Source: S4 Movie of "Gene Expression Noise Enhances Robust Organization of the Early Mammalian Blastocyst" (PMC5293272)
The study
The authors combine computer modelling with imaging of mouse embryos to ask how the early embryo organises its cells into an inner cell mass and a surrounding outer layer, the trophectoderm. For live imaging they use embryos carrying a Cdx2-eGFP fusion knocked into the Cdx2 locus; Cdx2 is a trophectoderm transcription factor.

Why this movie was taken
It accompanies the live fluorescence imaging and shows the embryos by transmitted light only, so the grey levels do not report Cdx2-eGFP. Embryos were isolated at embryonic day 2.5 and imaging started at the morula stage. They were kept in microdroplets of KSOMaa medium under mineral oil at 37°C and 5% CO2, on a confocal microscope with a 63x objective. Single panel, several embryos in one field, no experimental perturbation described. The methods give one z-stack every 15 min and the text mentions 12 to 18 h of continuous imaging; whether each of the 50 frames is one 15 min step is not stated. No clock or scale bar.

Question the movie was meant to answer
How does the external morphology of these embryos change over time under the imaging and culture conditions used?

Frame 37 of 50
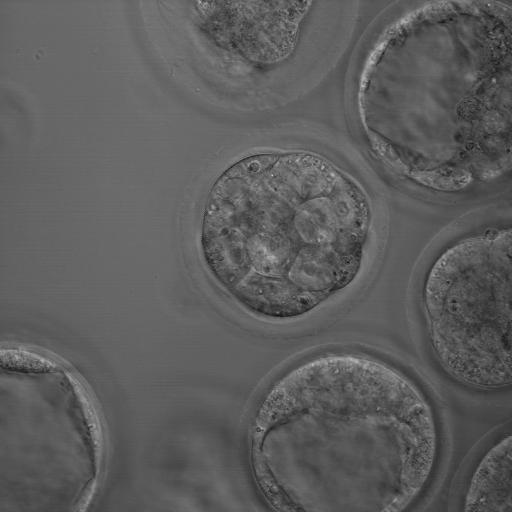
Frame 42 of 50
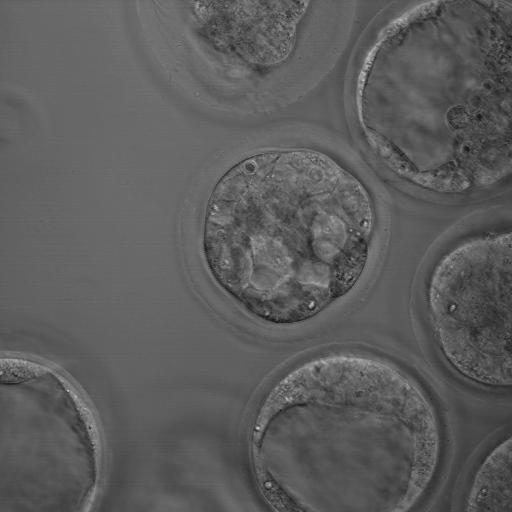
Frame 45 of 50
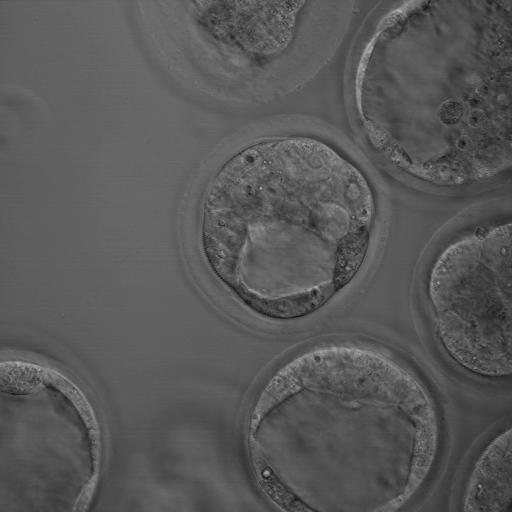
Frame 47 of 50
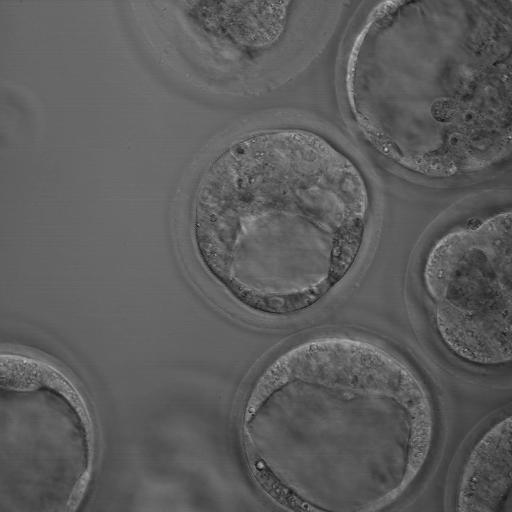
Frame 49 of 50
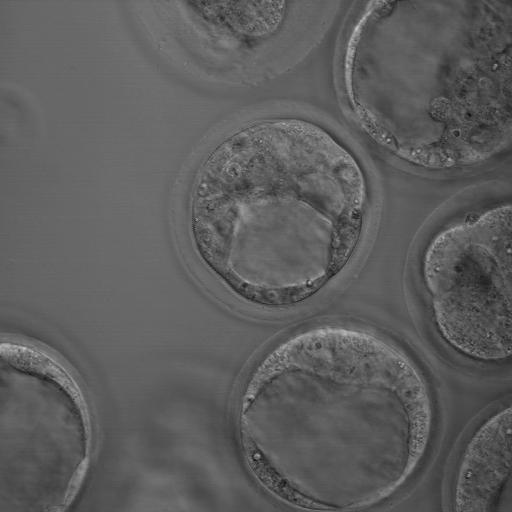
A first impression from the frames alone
Several angular pockets join into one blastocoel within a few frames. Seen: a bright granular patch (about frames 36 to 38) becomes a sharp-cornered pale polygon. Smaller pale spaces appear to its right and beneath it (40 to 42). The partitions then disappear, and by frame 45 there is one smooth-walled space that keeps enlarging. Established: in mouse embryos, fluid can fracture cell contacts into small lumens that coarsen into one cavity. Inference: this embryo shows the late, large-pocket stage of that process, ending when the partitions part. The order of events is visible without any label, so the timing of partition loss could be measured. The pockets could still be linked above or below this section.

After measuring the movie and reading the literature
Fluid pockets may join into the blastocyst cavity
In one of three mouse embryos watched without labels, two pale patches between cells become one smooth cavity within about three frames, which fits the known joining of small fluid pockets, but a single optical plane cannot show that the pockets were ever separate.

The test that would decide this, whether the pockets are separate in the z-stacks, could not be run: only one transmitted-light plane is available. What follows concerns one event in one embryo.

A mouse blastocyst gains its cavity when outer cells move fluid inward and spaces open between cells. The first reader saw angular pockets in the central embryo become one cavity between frames 36 and 45. The outcome is real; the early stages need correcting.

After alignment I measured brightness and fine texture. The finished cavity is smooth (about 1-2), tissue granular (4-7). The bright polygon of frames 36-43 is granular, becoming smooth only at 44-45, so it may be fluid blurred by cytoplasm or simply pale cytoplasm. The first clear space is a slit beneath it at frame 41, a round chamber at 42, with a second pale space to the right. By eye a wall parts them at 42. Its contrast falls from 30.6 to 19.4, 17.2 and 9.3 over frames 42-45, but 30.6 is no greater than in other tissue, so the number alone does not prove a wall. The largest smooth area goes from 25 px at 42 to 253, 1272 and 2780 at 45, and 4906 at 50. A third pale body never visibly joins.

The field jumps between 44 and 45, making that step less secure. Inner cells and outer rim keep ordinary frame-to-frame correlation at 41-45 while the cavity zone changes, so a roll or refocus is unlikely.

Joining of at least two large pockets is the best reading, about 60%. The main rival, 35%, is one cavity continuous out of plane, swelling into this section around a crossing cell. Fracture of contacts by pressure is untested.

It does not repeat. Of two other cavitating embryos in the field, none shows joining: the top-right grows one pocket, and the bottom embryo's apparent vanishing wall is the cavity edge moving outward. S3 shows nuclei only; S1 and S2 are simulations, unopened.

The source paper uses the movie only to show normal morphology. None of its six figures plots pockets joining, and its model imposes the cavity from one point. The biology is in print: pockets at the base of outer cells coalesce into the mouse blastocoel (PMC6912163), and late coalescence is named in a coarsening theory (PMC8445475). One unlabelled, single-plane example adds almost nothing, so I score it low.

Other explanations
(a) One cavity, continuous out of plane, swells into this section around a cell or cell corner crossing it: 35%. For: the polygon and upper-right patches are bright and granular before sharpening, as if fluid lay above or below cytoplasm (inference); the wall is not distinctive in contrast; both neighbours grow a single cavity in plane. Against: a slit and borders look sharp at 41-42. Needs the z-stacks, which are not available.

(b) Stage or focus change: under 5%. There is a real jump at 44-45, but contrast and texture already fall at 43-44, and inner cells and rim keep ordinary correlation.

(c) Pale cytoplasm or vacuoles inside cells: unlikely for the lower chambers, which become the cavity; quite possible for the early polygon and for the upper-right body, which resembles a pale cell at 36-38 and 47-50. Needs a membrane marker; not available.

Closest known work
Nearest: PMC6912163 (opened at passages), Ryan et al. 2019, mouse: early fluid forms multiple pockets at the base of trophectoderm cells that coalesce (it cites Motosugi 2005 and Dumortier 2019); microlumina coalesce over 2-3 h and individual microlumina merge with the main lumen. Same: organism, stage, place, many to one. Different: labelled; here one unlabelled plane and large pockets only. Left as new: nothing beyond one more example.

PMC8445475 (opened): coarsening theory; contacts fracture into microlumens, and coalescence of colliding lumens may be observed in late stages of mouse blastocoel formation.

PMC8096435 (opened): mouse blastocoel growth in normal and myosin-mutant embryos, with fluid-filled vacuoles in single-celled embryos; bears on the vacuole rival.

PMC3088645 (opened): earlier embryo model; says the blastocoel begins with secreted vacuoles that coalesce.

Dumortier 2019 and Motosugi 2005: seen only as citations, not opened.

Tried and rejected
Bottom embryo as a repeat: withdrawn, since its bright wall persists as the moving cavity edge. Wall contrast as proof of a partition: not distinctive against other tissue at frame 42. Smooth-area detection at frames 36-41: found no smooth pocket, but the same measure misses a visible small pocket in the top-right embryo, so this does not prove absence. Roll or refocus as the cause: not supported. All pale bodies joining: the upper-right one does not. S3 as a test: no membrane or cavity signal. Minutes were not claimed as measured, because the frame interval is not stated.

